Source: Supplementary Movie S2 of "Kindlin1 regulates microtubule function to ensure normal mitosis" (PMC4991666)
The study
The authors remove Kindlin1, an integrin-binding adhesion protein also found at centrosomes, from mouse epidermis and from cultured MDA-MB-231 human breast cancer cells, and examine mitosis and microtubules.

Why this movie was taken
It is an example from the live imaging of cells treated with Kindlin1 siRNA, transfected 48 h before imaging; a companion movie shows a non-targeting siRNA control. Cells stably express histone H2B fused to DsRed, which marks DNA, shown here in grey. Microtubules and the spindle are not labelled; the spindle's position is inferred from the chromosomes. Widefield fluorescence, 40x objective, 37°C, five Z planes 1 micron apart, captured every 10 min for 8 h; this clip has 18 frames. How the planes were combined is not stated. Single panel, no printed clock or scale bar.

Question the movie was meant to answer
How do the chromosomes of this cell move through mitosis, and in what plane do they separate relative to the substratum?

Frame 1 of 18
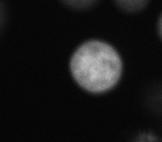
This is a human breast cancer cell depleted of Kindlin1, and its chromosomes are still enclosed in a nucleus. H2B-DsRed sits in the nucleosomes, so it reports DNA packing: here the chromatin fills a round, sharply bounded territory, with denser patches but no separate threads. The darker pockets are probably nucleoli, which exclude most DNA. That fits interphase, perhaps late G2 or the first hint of prophase, although H2B alone cannot date the cell cycle. Neighbouring nuclei are dimmer, through lower expression or a different focal height.

In a normal division, chromosomes condense, the nuclear envelope breaks down, and microtubules from two centrosomes capture the kinetochores and gather the chromosomes on a metaphase plate. Once all are attached, the checkpoint is satisfied, cohesin is cut and the sisters part along the spindle axis. In other adherent cells, integrin adhesion and astral microtubules pulled by cortical dynein usually hold that axis parallel to the substratum, so both daughters stay attached.

Kindlin1 activates integrins and also resides at centrosomes, so its loss could disturb spindle assembly, chromosome alignment or orientation. With the spindle unlabelled, the plate's shape and the focus of the separating sisters must reveal its axis. One cell can illustrate a defect but cannot establish its cause.

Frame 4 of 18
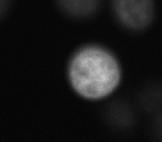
The cell remains in interphase over these 30 minutes, and its nucleus turns by about half a revolution. The whole H2B pattern, including two H2B-poor pockets that are probably nucleoli, keeps its arrangement while shifting one way around the nucleus: about 30 degrees in the first ten minutes, then about 80 degrees in each of the next two, roughly 195 degrees in all. Because the pattern turns as one piece, remodelling nucleoli or a changing focal section cannot explain it, although frames 10 min apart do not show the path between them.

In other cultured cells, dynein and microtubules linked to the nuclear envelope through LINC complexes can rotate the nucleus. A loosely attached, rounded cell could also turn as a whole, and without a cytoplasmic marker the movie cannot separate these. Nor can it tie the rotation to Kindlin1 loss.

The chromatin shows no threads and the nucleus keeps its size and smooth boundary. Persistent pockets argue against advanced prophase, when nucleoli normally disassemble, so no spindle axis can be read yet.

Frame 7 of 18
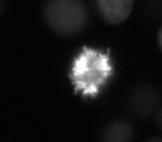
The cell has entered mitosis and moved quickly from prophase to prometaphase. Ten minutes before this frame, its chromatin had resolved into fine strands inside a slightly smaller, still smooth nucleus, with one probable nucleolar pocket remaining. Now the H2B signal forms dense clumps with chromosome arms projecting outward, and the smooth boundary has gone. The nuclear envelope therefore probably broke down within that last interval, after Cdk1-driven condensin activity and histone changes had compacted the chromosomes.

The chromosomes form an uneven ring around an H2B-poor centre. In other human cells, early prometaphase chromosomes often encircle the nascent spindle, with arms pushed outward by microtubules and chromokinesins. Seeing such a ring face-on would suggest a spindle pointing steeply toward the substratum. Chromosomes still lying where the nuclear periphery was could look similar, however, and early spindles often reorient, so neither the division plane nor a Kindlin1 effect can be read yet.

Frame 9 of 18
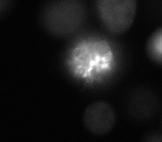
The cell is still in prometaphase, and its chromosomes are moving inward from the ring without yet forming a clear metaphase plate. Ten minutes after the ring, they made a rosette with arms radiating around a much smaller H2B-poor centre. In other human cells, kinetochore capture and motors such as CENP-E draw chromosomes toward the spindle equator while polar forces push their arms outward. A rosette seen face-on strengthens the earlier suggestion of a spindle pointing steeply toward the substratum.

In the next ten minutes the rosette gave way to a sharp, irregular oblique ridge of chromatin within a broad, blurred disc. Probably the chromosome array has tilted or shifted in height as the spindle rocks or the rounded cell lifts, leaving only part of it within the imaged depth. Incomplete congression, or even an early vertical separation, could look similar, but two distinct chromatid sets cannot be resolved. Twenty minutes after probable envelope breakdown, such disorder need not reflect Kindlin1 loss.

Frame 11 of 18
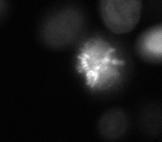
The cell still has no single flat metaphase plate about 40 minutes after probable envelope breakdown, and its chromosomes now lie in a branched array. The oblique ridge first bent into an arch beside looser clumps. Ten minutes later, two chromatin bands converge on a dense cluster, roughly as a V. Short, nearly parallel arms cross one band, while other arms stray beyond the far end of the second.

Microtubules are probably still rearranging the chromosomes, and unattached kinetochores would keep the checkpoint active, though neither is labelled. In other cancer cells, V- or Y-shaped arrays can form between three or more spindle poles, which would fit a centrosome or pole-focusing fault. A buckled or tilted bipolar array could look similar, and an oblique early anaphase is possible, but the bands still join and no two matching sets are resolved.

This branching weakens the earlier simple reading of one steep spindle axis. Surrounding blur suggests chromatin at other heights, so the division plane remains unread.

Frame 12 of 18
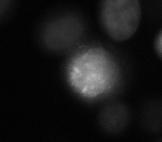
The chromosomes have probably moved mostly out of the imaged depth as the rounded cell or its spindle shifted. Within ten minutes the branched H2B array has given way to a broad, hazy disc, with only a few short streaks near one side and the lower edge that are probably chromosome arms still in focus. The cell's H2B signal has hardly fallen, and DNA cannot have dispersed so completely while those arms stay condensed, so the haze is better read as chromatin above or below focus, perhaps with some unbound H2B in the cytoplasm. The nearest interphase nucleus is as sharp as before, so the change belongs to this cell and not to the microscope's focus.

About 50 minutes after probable envelope breakdown, the disc is about nine-tenths as wide as the interphase nucleus was, which would fit a metaphase plate tipped nearly face-on, with a steep spindle. Blur widens the disc, however, and a still-disordered array or sisters separating vertically could also look like this; two stacked sets are not resolved. The streaks do not preserve the V, so a multipolar spindle is neither confirmed nor excluded, and anaphase cannot be called.

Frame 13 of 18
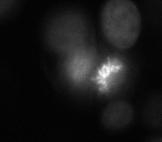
The cell has probably entered anaphase, with its sister chromatids separating along an axis tilted out of the substratum plane. H2B now marks two masses either side of where the single haze lay: a sharp, compact band of chromosomes and a diffuse patch too blurred to show arms. The known neighbour is still visible beyond that patch, so the patch is probably the second set, above or below the imaged depth. The sideways gap adds that the division is oblique rather than purely vertical.

The sharp band bows toward its partner, and several arms point that way, as expected if kinetochores lead poleward and arms trail. If so, APC/C activated separase, which cut cohesin, within roughly an hour of probable envelope breakdown.

Two masses favour a bipolar spindle seen tilted over the earlier multipolar idea, although a third set out of focus remains possible. Spindle tilt fits weakened adhesion or astral guidance, but this cell cannot attribute it to Kindlin1 loss.

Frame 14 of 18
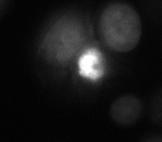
The chromosomes have probably compacted into a late-anaphase or early-telophase set, while the sister set has gone far out of focus. Within ten minutes the loose band and its free arms have become one small, very bright H2B mass, curved like a horseshoe around a dimmer notch. In other human cells, chromatids reach peak compaction in late anaphase, and a set seen partly end-on often forms a ring or horseshoe around spindle microtubules.

The partner has not rejoined it. The patch has spread into a broad, faint halo that reaches around the horseshoe, lies mostly on the side away from the notch and overlaps the dim neighbour, which looks brighter for that reason. Horseshoe and halo each hold roughly half of the cell's H2B, as expected of two sister sets; an undivided plate, or chromosomes collapsed together, would put nearly all of it into the bright mass. The notch faces away from the halo, so it probably marks the poleward side.

The sets now appear closer together sideways, yet the partner is more defocused than ten minutes ago. Both changes fit a steeper axis, with the sisters far apart in height and offset only modestly in the plane of the substratum. The cell as a whole may have tipped; the movie cannot say whether the spindle or the cell turned.

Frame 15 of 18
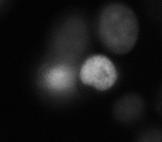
The cell has exited mitosis: its chromosomes now lie in two separate masses, at least one of them rebuilding an interphase nucleus. Within ten minutes the compact H2B horseshoe has swelled to roughly one and a half times its area, dimmed, and become a smooth-edged, granular nucleus. Loss of Cdk1 activity probably let chromatin decondense as an envelope re-formed and nuclear import inflated it. An H2B-poor pocket lies on the side where the horseshoe was notched, so it may be left from the poleward face of the anaphase set.

The partner has drawn together from a wide halo into a smaller, brighter blur, so it has come closer to focus. It is still too diffuse to be staged, while the sister and a neighbouring nucleus are sharp. It therefore lies above or below them, supporting the anaphase call and a division tilted out of the substratum plane. The clear sideways gap, wider than in anaphase, means the daughters are not simply stacked and that the pair is moving toward the plane of the substratum, by tipping, flattening or pulling apart.

Two masses of similar H2B content favour bipolar division; cytokinesis and Kindlin1's role remain unseen.

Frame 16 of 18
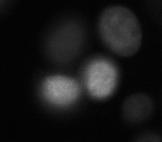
The two daughters are probably settling to a similar height after their tilted division, as both nuclei re-form. The partner, a featureless glow ten minutes ago, now has a rounded outline and faint grain. Its sister has become oval and slightly blurred, losing its visible H2B-poor pocket. The nearest neighbour stays crisp, so a focus shift alone is an unlikely explanation, though it may contribute. In other adherent cells, daughters flatten as integrin adhesions and actin re-form after mitosis, which could level such a pair; neither is labelled here.

The partner can now be staged: it too looks decondensed, and its size and H2B brightness roughly match its sister's. That strengthens the reading of a bipolar division into two similar sets, with no lagging chromatin or micronucleus resolved, although blur could hide small fragments.

The daughters now lie nearly side by side, so their present position says less about the spindle axis than their height mismatch did earlier. Cytokinesis still cannot be judged from H2B.

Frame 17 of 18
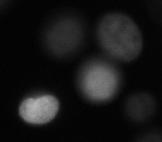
The daughters have moved apart, and one is probably spreading or migrating away as it re-establishes adhesion. Its nucleus, likely the former partner, has travelled most of a nuclear length in ten minutes while its sister barely moved, so a clear gap now separates them. Cortical actin and new integrin contacts could drive this, but neither is labelled, and a loosely attached cell could also drift.

The travelling nucleus has come into sharp focus, while its sister has become a dimmer, rounder blur, more likely out of focus than depleted of H2B. The nearest neighbour remains fairly crisp, so the daughters still differ in height. This corrects my earlier suggestion that they were levelling: they probably passed through a similar height only briefly.

The sharp nucleus is smooth and finely granular, as expected of decondensed chromatin. Its notch could be left from the curved anaphase chromosome set or be pressed in by a centrosome or cytoskeleton. The wide separation suggests cytokinesis is well advanced, though a thin bridge would be invisible.

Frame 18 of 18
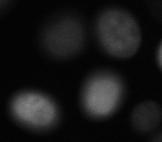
Both daughters are in early interphase, probably G1, and still shifting before they settle. Their separation barely changed over these ten minutes. This time the former laggard moved, by nearly half a nuclear length, while its sister shifted only slightly, so my earlier picture of one daughter travelling away looks too simple. A dim neighbour moved in a similar direction but the nearest one did not, which argues against stage drift; crawling, spreading or loose attachment could each contribute.

The notched nucleus has become a smooth, blurred oval. Envelope expansion through nuclear import could have rounded it out, but it also left focus while the nearest neighbour stayed textured, so tilt or a height change could hide the notch and explain the dimming. Such changing focus makes the daughters' late heights poor evidence for spindle orientation.

Overall, H2B supports a bipolar, probably oblique division into two similar nuclei, with anaphase about an hour after probable envelope breakdown. The exact angle, completed cytokinesis and Kindlin1's role remain unestablished.

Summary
A dividing cell packs its DNA into chromosomes, attaches sister chromatids to opposite spindle poles, separates them and rebuilds two nuclei. H2B-DsRed shows only the DNA, so spindle behaviour is inferred. From 0 to 30 min this Kindlin1-siRNA cell stayed in interphase, its nucleus turning about half a revolution. Chromatin strands appeared by 50 min, and the nuclear envelope probably broke down by 60 min, leaving chromosomes in a ring that filled into a rosette by 70 min. At 80–100 min the chromosomes formed a ridge, then a branched array, and at 110 min most left focus; no stable edge-on plate was seen. At 120 min a sharp chromosome band beside a blurred mass suggested anaphase, about an hour after breakdown. At 130 min one set was a compact horseshoe and the other a wide, faint halo far from focus, each with roughly half of the H2B. By 140 min one nucleus had re-formed beside a blurred partner. By 170 min two similar daughter nuclei lay well apart, probably in early G1.

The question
The movie answers this largely, without an angle. The chromosomes pass from a ring and rosette (frames 7–8) through an irregular, branched array (frames 9–11) to a separation into two sets (frames 13–15). They separate along an axis tilted well out of the substratum plane: frames 13, 14 and 15 each pair a sharp set with one out of focus, and the mismatch is greatest in frame 14. The sideways offset is about half a nuclear diameter in frame 13, probably less in frame 14, and wider again in frame 15. In the control movie, and in the other Kindlin1-siRNA movie, the first anaphase frame shows both sets sharp and about one nuclear diameter apart, after a flat edge-on plate. The authors' caption calls this division "toppled", which fits. Frame 12's haze could be a plate tipped nearly face-on but is ambiguous. Without Z positions the angle cannot be measured, and later daughter heights are unreliable. Because the other depleted cell divided in the plane, and each movie is one cell, these movies cannot establish Kindlin1's role.

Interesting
1. The nucleus turned about 195 degrees in 30 minutes before mitosis (frames 1–4). Dynein pulling through LINC complexes, or a weakly anchored cell turning, could cause this. Confidence in the turning is high, in its cause low. Faster imaging with nucleolar and membrane markers, plus dynein or LINC inhibition in control and depleted cells, would test it.

2. The chromosomes branched into a V before dividing in two (frame 11). The spindle could have been transiently multipolar, with poles later clustering, or a bipolar plate could have been buckled or tilted. Confidence in multipolarity is low. Live tubulin and centrin imaging with full Z stacks would separate these; HSET (KIFC1) inhibition would test pole clustering.

3. The daughter nuclei moved apart and took turns shifting after mitosis (frames 16–18), while the nearest neighbour moved much less. The daughters could be crawling, respreading or weakly attached. Confidence in movement is high, in cause low. Actin and paxillin imaging, with Kindlin1 rescue by wild-type or integrin-binding mutant, would test it.

